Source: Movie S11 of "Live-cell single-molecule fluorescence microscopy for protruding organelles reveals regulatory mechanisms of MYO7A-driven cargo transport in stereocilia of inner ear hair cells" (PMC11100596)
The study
The authors use a dual-view light-sheet microscope (diSPIM) to follow single myosin molecules in stereocilia, the F-actin-based protrusions on the apical surface of hair cells, in cultured mouse vestibular epithelia. They ask how myosin motors behave there when dimerised, anchored to the membrane or tethered to F-actin.

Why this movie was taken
A P2 mouse vestibular hair cell co-expresses HaloTag-MYO10-MD-FKBP (a MYO10 motor fragment lacking its tail and coiled coil, used as a comparison for MYO7A) and FRB-PST-EGFP (the F-actin-binding PST domain of Harmonin b). AP21987 (500 nM) links the two. One panel, apparently inverted greyscale (dark = signal): sparse JFX554 label (0.3 nM) on HaloTag. Single plane, every 100 ms, 0 to 49.9 s. Scale bar 5 µm. Magenta circles, if present, mark molecules the authors selected.

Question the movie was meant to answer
How do individual labelled motor molecules behave over time in stereocilia when linked to an F-actin-binding domain?

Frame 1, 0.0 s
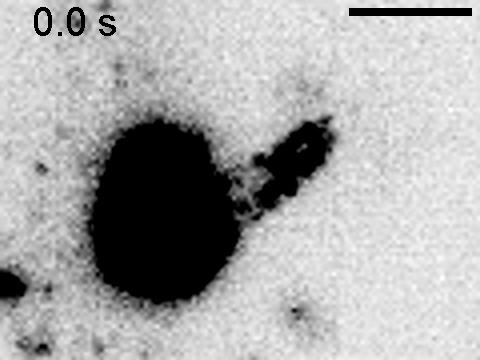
A vestibular hair cell senses head movement with its hair bundle, a staircase of stereocilia rising from the apical surface. Each stereocilium is a core of parallel, cross-linked actin filaments with barbed ends at the tip, so a barbed-end-directed myosin such as MYO10 can walk tipward and, in native cells, related motors carry cargo there. Here the MYO10 motor lacks its own coiled coil and tail, so it should be unable to dimerise normally. AP21987 instead joins its FKBP to FRB on the actin-binding PST domain, giving the motor a second grip on the filament. That tether might keep a single motor from diffusing away between steps, or might act as a brake; following JFX554-labelled molecules should tell which.

At the start, the motor construct fills the cell body, about 6–7 µm across and saturated, and has already entered the bundle. Motor signal is dense along the middle and distal bundle, where single molecules merge, but sparser near the base, where separate spots and short streaks appear. This distribution fits tipward accumulation or retention on actin, though the single optical plane may miss part of the base. One frame cannot distinguish walking motors from bound or diffusing ones.

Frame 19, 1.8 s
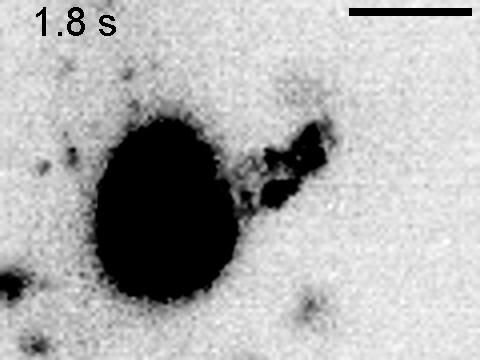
The bundle is losing visible motor faster than the cell body resupplies it. At 0 s the labelled motor formed an almost continuous mass along the middle and distal stereocilia. Gaps open in mid-bundle by about 0.9 s, and by 1.8 s a distal patch and a smaller patch nearer the base are largely separated, with only faint signal at the extreme tip. A spot that was prominent there at 0.3–0.6 s has faded, so the construct is not steadily building up at the tips over this interval.

Photobleaching of JFX554 at the start of illumination is a likely cause, perhaps with some motors unbinding or leaving the plane. The saturated cell body would conceal a similar loss. The surviving patches show no clear procession tipward, which would suit motors held on actin by the PST tether, but each contains several merged molecules whose turnover could hide walking. The sparse base flickers without a traceable run.

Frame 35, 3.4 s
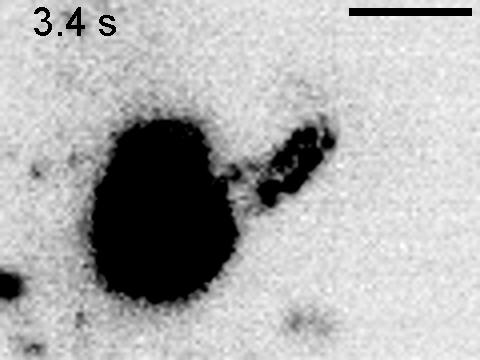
The bundle goes on losing labelled motor, while what remains sorts into strands. The densely labelled part of the bundle shrinks by about a sixth between 1.8 and 3.4 s. The gap between the proximal and distal patches has closed by about 2.1 s, so their separation was a passing arrangement of molecules within a steady overall loss. Bleaching is a likely cause, with any fresh motor from the cell body too little to balance it.

Motor now lies in roughly two strands along the bundle axis, probably following neighbouring stereocilia or rows of them, as expected if the construct is on the actin cores. Within these strands, spots merge and split between frames, showing local turnover or short movements without a traceable tipward run. Two spots beyond the distal patch at 2.1 s are gone by 2.3 s, but another at the distal edge stays nearly in place from 2.6 to 3.4 s. That pause could reflect PST tethering or a motor that has run out of track. At the base, a spot appears beside the cell body at 3.1–3.4 s, perhaps motor entering the bundle.

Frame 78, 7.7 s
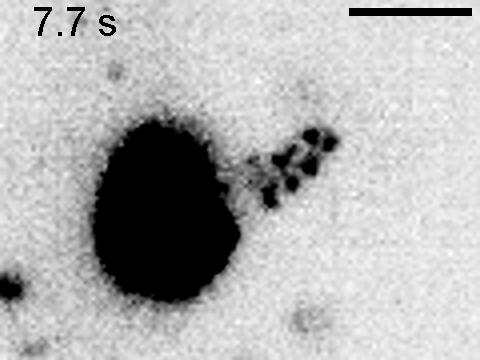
The labelled motor is thinning out along the bundle and is now concentrated at a few stable sites. The two nearly continuous strands at 3.4 s break into separate spots by 5.6 s, and about six or seven remain at 7.7 s. Bleaching, unbinding or both could cause the loss.

Several clusters keep their places for seconds with no break in their signal, notably the most basal of them and one at the distal end. MYO10 moving smoothly in filopodia has been clocked at about 1.4 µm/s, with stalls and random back-and-forth motion between runs (PMC5077179), so a steadily walking motor would have travelled several micrometres in this time. These clusters are not travelling, although molecules may exchange within them. PST tethering to actin could hold them. Alternatively, they mark the tips of stereocilia of different heights, so my earlier reading of the strands as tracks along actin cores is uncertain.

Near the base, a chain of weaker spots appears at 4.8 s and largely fades by 5.6 s, suggesting briefer visits there, with no run traceable toward the clusters.

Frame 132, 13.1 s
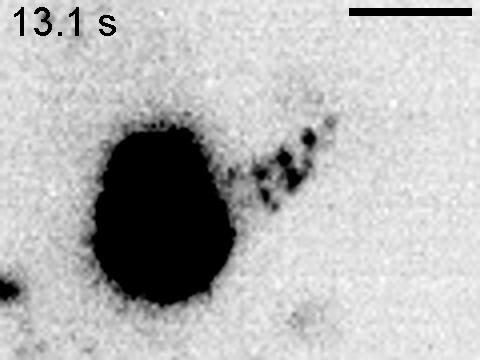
A motor molecule leaves the cell-body edge and advances into the base of the bundle, while most labelled motor stays at fixed sites. The authors circle this molecule from 10.6 to 11.3 s: it moves about 0.9 µm tipward along the bundle, roughly 1.3 µm/s, then fades from view beside the basal cluster. The direction suits a barbed-end-directed myosin, and the speed is close to the smooth runs of MYO10 reported in filopodia (about 1.4 µm/s, PMC5077179). The motor here lacks its own coiled coil, so an actin grip through PST might help it walk, but pairing of motors or a short diffusive excursion could also give this path.

The held clusters lose label in abrupt steps. The basal cluster, steady until 11.3 s, loses about half its dense area within 0.1–0.2 s at 11.4 s and leaves a smaller spot in place. The most distal cluster drops away at 12.9 s. Sudden loss without movement fits a dye bleaching or going dark, or one molecule letting go, better than gradual exchange. A fainter spot about 0.8 µm beyond the lost distal cluster at 13.1 s is one of several brief visits out there since about 10 s. The mid-bundle and subdistal clusters keep their places throughout, as PST tethering to actin, or arrest at the tips of shorter stereocilia, would allow.

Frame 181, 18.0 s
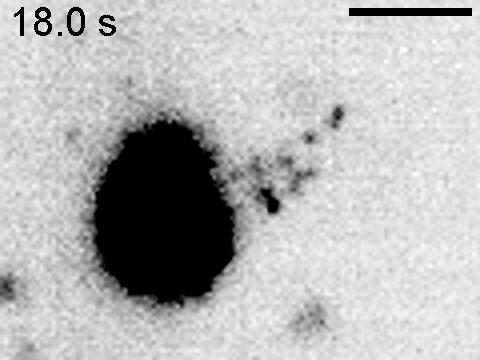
Motor construct is captured at a new site near the distal end of the bundle after wandering along it. Between 15.2 and 15.9 s, spots appear beyond the subdistal cluster at positions scattered over about 1.3 µm, outward and inward by turns. From 16.0 s one position is occupied continuously, within about 0.1 µm, through 18.0 s. That looks like diffusion along a stereocilium followed by binding, perhaps at a tall stereocilium's tip, and not a steady walk to it, although more than one molecule may be involved.

The older sites hold on or lose label in steps. The basal spot left at 11.4 s stays in place all through this interval. Its brightness flickers from frame to frame and it is fullest when other motors pass close by, so it need not have emptied and refilled. The strong subdistal spot drops abruptly at 15.2 s to a weaker one in the same place, as if one of a few labelled molecules there bleached or let go. The mid-bundle cluster shrinks and has lost its dense core by about 17.5 s. Between these sites, faint spots change position in nearly every frame, so two populations share the bundle: motors held on the actin core, and motors that are free or only briefly bound.

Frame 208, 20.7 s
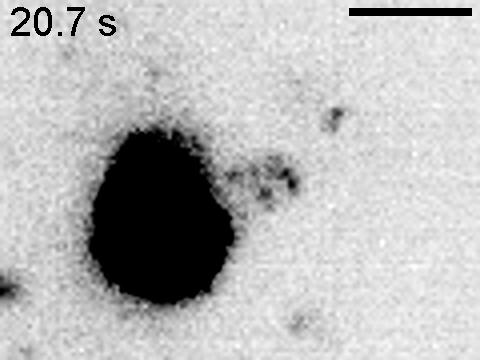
The bundle's most distal site keeps its motor without a break, while another held molecule is suddenly lost. Distal motor is present in every frame from 18.0 to 20.7 s, within about 0.1–0.2 µm. Its brightness varies about twofold between frames, weak at 19.4 s and strong at 19.8 s, but never falls to background, so one or a few retained molecules with flickering dyes, or small focal shifts, explain it without repeated exchange. This strengthens the case for a stable hold, perhaps at a tall stereocilium's tip.

About 1.5 µm closer to the cell body, the subdistal spot that had survived the loss at 15.2 s disappears within about 0.1–0.2 s just after 19.1 s. Spots seen around it at 18.4–18.9 s, forming a short chain, shift or vanish from frame to frame, so they are mobile motors passing a held one. The distal site does not brighten as the held spot goes, so its molecule probably bleached or unbound and did not walk there.

The basal site gains extra signal beside it at 19.0–19.4 s, then returns to its usual level without emptying. A mid-bundle pair strengthens at about 20 s. No spot bridges the micrometre between them, so separate arrivals are more likely than a transfer.

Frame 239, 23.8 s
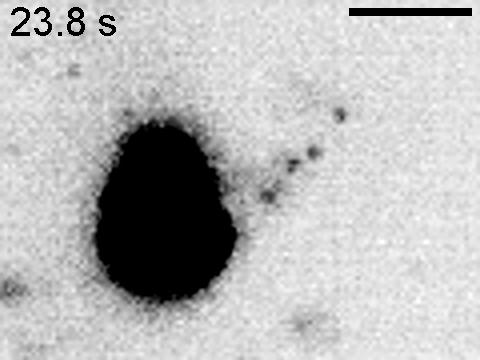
Held and mobile motors now stand out clearly from each other as the rest of the bundle clears. The motor construct remains at the most distal site within about 0.1–0.2 µm in every frame. The basal site likewise keeps its place to 23.8 s, brightening for a moment at 21.2 s as motor also shows at the edge of the cell body. That edge spot is gone by 21.4 s, a brief visit without a resolved destination.

Between the mid-bundle and distal sites, one or two motors move freely. A spot about 1 µm short of the distal site at 21.2–21.6 s is replaced by one roughly 1.4 µm closer to the cell body at 21.7 s. Motor then pauses for about half a second, within 0.2 µm, at 21.9–22.5 s, and afterwards jumps outward and inward by around half a micrometre from frame to frame. Net displacement between frames a second apart can look like tipward walking, but the reversals in between indicate diffusion along a stereocilium, or turnover, interrupted by short binding.

The mid-bundle pair fades by 22.8 s. The four spots in a rough line at 23.8 s are therefore not four equal sites: the basal and distal ones are held, while the two between them are moving.

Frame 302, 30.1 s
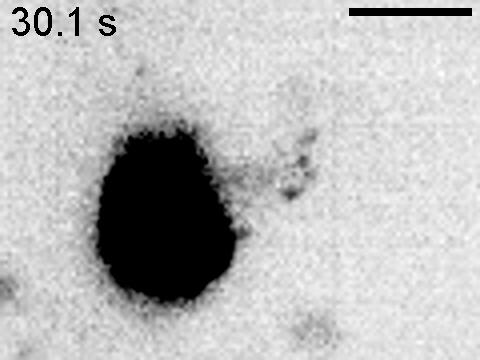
Motors move tipward and then stop, the behaviour that a walking motor with an actin tether could produce. The authors circle one spot on the distal side of the bundle from 26.4 to 27.1 s as it advances about 0.4 µm, roughly 0.6 µm/s. A spot then continues outward along the same line to about 1.4 µm from the start by 28.5 s and holds there through 30.1 s. Another motor resting in its path makes the identity uncertain at about 27 s.

A second circled particle leaves the cell body at 27.3 s and moves about 0.75 µm into the bundle base by 28.0 s, roughly 1 µm/s. It creeps less than 0.1 µm more, stays in place until 29.3 s and is gone at 29.4 s. It far outshines other spots, so it may carry several labelled molecules, and its all-at-once loss suggests that it detached or left the plane as a unit.

The most distal hold, unbroken since 16.0 s, ends within a frame or two at 24.1 s. A weaker, shifting spot visits at 24.4–24.9 s but does not settle. The basal site is also lost, at about 28.4 s. Meanwhile a mid-bundle spot arrives at 24.4 s and stays within about 0.1–0.2 µm to 29.5 s, and a weaker spot persists at the cell-body edge from about 26.3 s. Abrupt losses fit single dyes bleaching or molecules unbinding.

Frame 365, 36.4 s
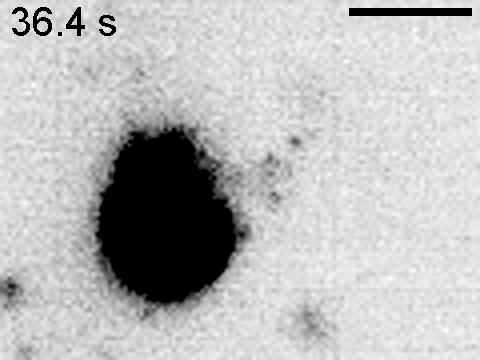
The motor that reached the distal side of the bundle stays held there, while other held motors are lost and not replaced. The distal spot, in place since about 28.1 s, keeps within about 0.1–0.2 µm until 35.1 s and is then gone. It drops out at 33.2–33.3 s and is back by 33.4 s, short enough for dye blinking, so no new motor need have bound. A hold of about 7 s after tipward displacement fits a motor tethered through PST, or one that ran out of track.

About 0.65 µm closer to the cell body, a second spot is clear at 31.5–32.7 s, then absent for over 3 s, and motor is back within about 0.1 µm at 36.4 s. That longer gap makes a fresh arrival at a reused position more likely than blinking.

The mid-bundle spot loses about half its brightness near 30 s and the rest after 32.4 s, two steps that suggest two labelled molecules bleaching or unbinding in turn. Other spots dart about: one moves about 0.7 µm tipward from 30.1 to 30.4 s, but at 30.5 s motor lies far closer to the cell body and no outward run continues.

The cell-body edge spot keeps its place while its brightness fluctuates. By 36.4 s the bundle holds one clear spot and weak neighbours, so loss is outpacing replacement overall.

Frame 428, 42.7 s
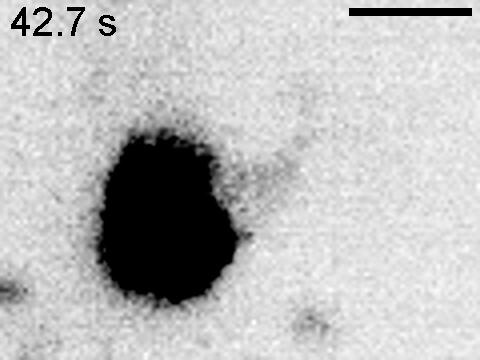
One motor position is held for about five seconds, while another motor slides back and forth along a neighbouring line. The held position, on the distal side, is occupied in most frames from 36.4 to 41.6 s, within about 0.2 µm, and then empties. At 38.4–38.5 s motor shows 0.5–0.7 µm farther out, at the place that was held until 35.1 s, but signal is still at the inner position at 38.4 s and again by 38.6 s. A second, passing motor explains this better than the held one leaving and returning.

At about 37.1–37.6 s motor forms a faint line of over 2 µm along the bundle axis. Several molecules, or fast movement blurred within an exposure, could spread it along one stereocilium or adjacent ones. A mid-bundle cluster stays within about 0.3 µm from 38.5 to 40.6 s.

From 41.1 to 42.2 s a spot to one side of this line changes position by up to about a micrometre, tipward and baseward by turns, with a pause at 41.3–41.5 s. Reversals along one line fit one-dimensional diffusion on or inside a stereocilium and not walking.

By 42.7 s no clear discrete spot remains in the bundle, though the cell-body edge spot persists. The faint haze could be rapidly diffusing or out-of-focus motor.

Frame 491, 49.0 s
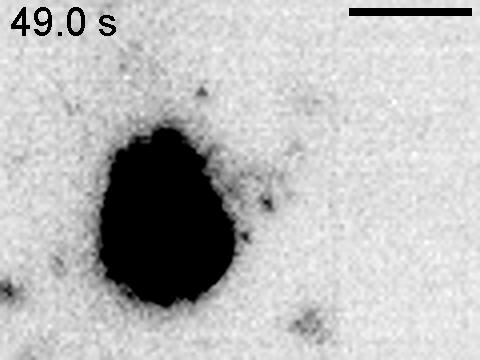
Motor returns to the bundle within 0.2 s, so the absence of discrete spots at 42.7 s was a brief gap and not final depletion. A spot appears at 42.9 s and lies a little farther out by 43.3 s, and a distal pair follows by 43.8 s. The outer position holds weak motor again at 45.0, 45.8 and about 48.0 s, within about 0.2 µm, which fits repeated binding or PST retention at one actin site, though blinking is possible.

Nearer the base, motor diffuses. From 46.2 s spots move rapidly along one line on the side of the bundle, and from about 47.5 to 49.0 s a single bright spot can be followed there in every frame. It reverses repeatedly between about 1.7 and 3.5 µm from the cell-body side, with steps of around half a micrometre per 0.1 s and no net tipward drift. That corresponds to a diffusion coefficient near 1 µm²/s, between the values reported for membrane-bound MYO10 (about 0.2) and cytosolic MYO10 (above 5; PMC5077179). It is too irregular for walking and probably reflects motor that is unbound, or only loosely held, along one stereocilium. At 49.0 s the spot lies at its basal end.

The cell-body edge spot has kept its place for about 22 s, with fluctuating brightness. Isolated motors beyond the cell's other side appear at different places, suggesting brief visits.

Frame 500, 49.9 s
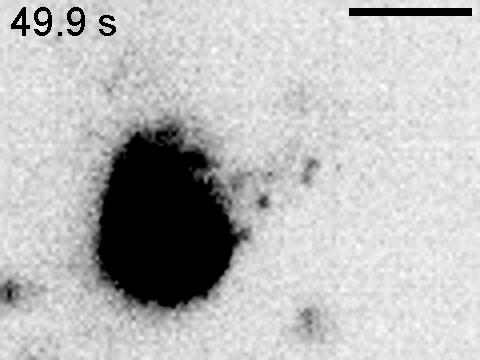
The motor construct switches from diffusing to more orderly behaviour: one particle is held near the base while another advances tipward along the same side of the bundle. The mover separates from the basal spot by 49.1–49.2 s and is about 1.3 µm farther out at 49.9 s. It advances in five of seven frame intervals, in steps of 0.1–0.4 µm, with two brief checks near the end. Such small, mostly outward steps differ from the half-micrometre reversals seen just before, so a directed run is a reasonable reading, although diffusion or replacement by another molecule could contribute. The authors do not circle it. Its speed, about 1.8 µm/s, is a little above the smooth runs of MYO10 reported in filopodia (about 1.4 µm/s) and well above those measured on actin bundles in vitro (about 0.7 µm/s; PMC5077179, PMC5025751).

Meanwhile, the basal spot stays within about 0.2 µm, and a distal spot, faint at 49.3 s and clear by 49.5 s, stays within about 0.1 µm as the mover draws close to it. The basal spot may be the motor that was diffusing until 49.0 s and has now bound. The cell-body edge spot also remains. PST tethering to actin could explain the held molecules, although motor-actin binding alone might do so.

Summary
Stereocilia are parallel actin cores with barbed ends at their tips, so a barbed-end-directed MYO10 motor can in principle walk tipward. Here the motor lacks its own coiled coil and, if AP21987 linked it, gains a second actin grip through PST.

At 0 s the motor construct filled the cell body and most of the bundle. Label thinned to about seven clusters by 7.7 s, probably mostly by bleaching, and the survivors lost signal in abrupt steps: the basal cluster at 11.4 s, distal ones at 12.9, 15.2 and 19.1 s. Long holds followed, at the most distal site from 16.0 to 24.0 s, mid-bundle from 24.4 s and on the distal side from about 28.1 to 35.1 s. Three motors circled by the authors advanced tipward, at 10.6–11.3, 26.4–27.1 and 27.3–28.0 s; the last then stopped until 29.3 s. Other motors slid back and forth, most clearly at 47.5–49.0 s. At 49.2–49.9 s one more particle moved about 1.3 µm tipward.

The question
The labelled motors show three behaviours. Some are held within about 0.1–0.2 µm for 5–8 s, often ending within a frame or two, so the true holding time may be longer if the dye bleached first. Some diffuse along a stereocilium at around 1 µm²/s, reversing every few frames. A few make short tipward runs of 0.4–0.9 µm at roughly 0.6–1.3 µm/s, sometimes starting from or ending in a pause. Over all tracked spots after 13 s, tipward displacements did not clearly outnumber baseward ones, so sustained walking is rare. Motor does not steadily accumulate at the tips.

The movie does not show that the PST tether causes this. Two movies in the paper's set, probably the MYO10 motor before and after membrane anchoring in another cell and without PST, also contain circled tipward runs at about 0.8–1.4 µm/s and spots that stay for seconds. Before about 15 s, merged molecules hide individual behaviour, and the construct identity here is inferred from file order.

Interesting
1. Tipward movement can end in arrest: the particle entering at 27.3 s stops by 28.0 s, and motor advancing from 26.4 s appears to end in a hold of about 7 s. PST binding, motor-actin binding or the end of a shorter stereocilium could stop it. Confidence is high for the first stop, moderate for the second because another motor lay in its path, and low for cause. Imaging F-actin and a tip marker such as EPS8 alongside the motor, with a PST mutant that cannot bind actin, would test this.

2. Motor diffuses for about 1.5 s before 49.0 s, then one spot is held near the base while another advances at about 1.8 µm/s, slightly above the smooth runs reported in filopodia (about 1.4 µm/s, PMC5077179). Confidence is high for the reversals and moderate for the run. A motor-dead mutant at lower label density, with displacement analysis, would separate walking from chance.

3. The bundle loses discrete label while the cell body stays saturated, so entry at the stereocilium base may limit resupply, or the cell-body motor may be bound or aggregated. Confidence is low, because saturation hides cell-body loss. Bleaching only the bundle and measuring recovery, with a freely diffusing HaloTag for comparison, would test it.

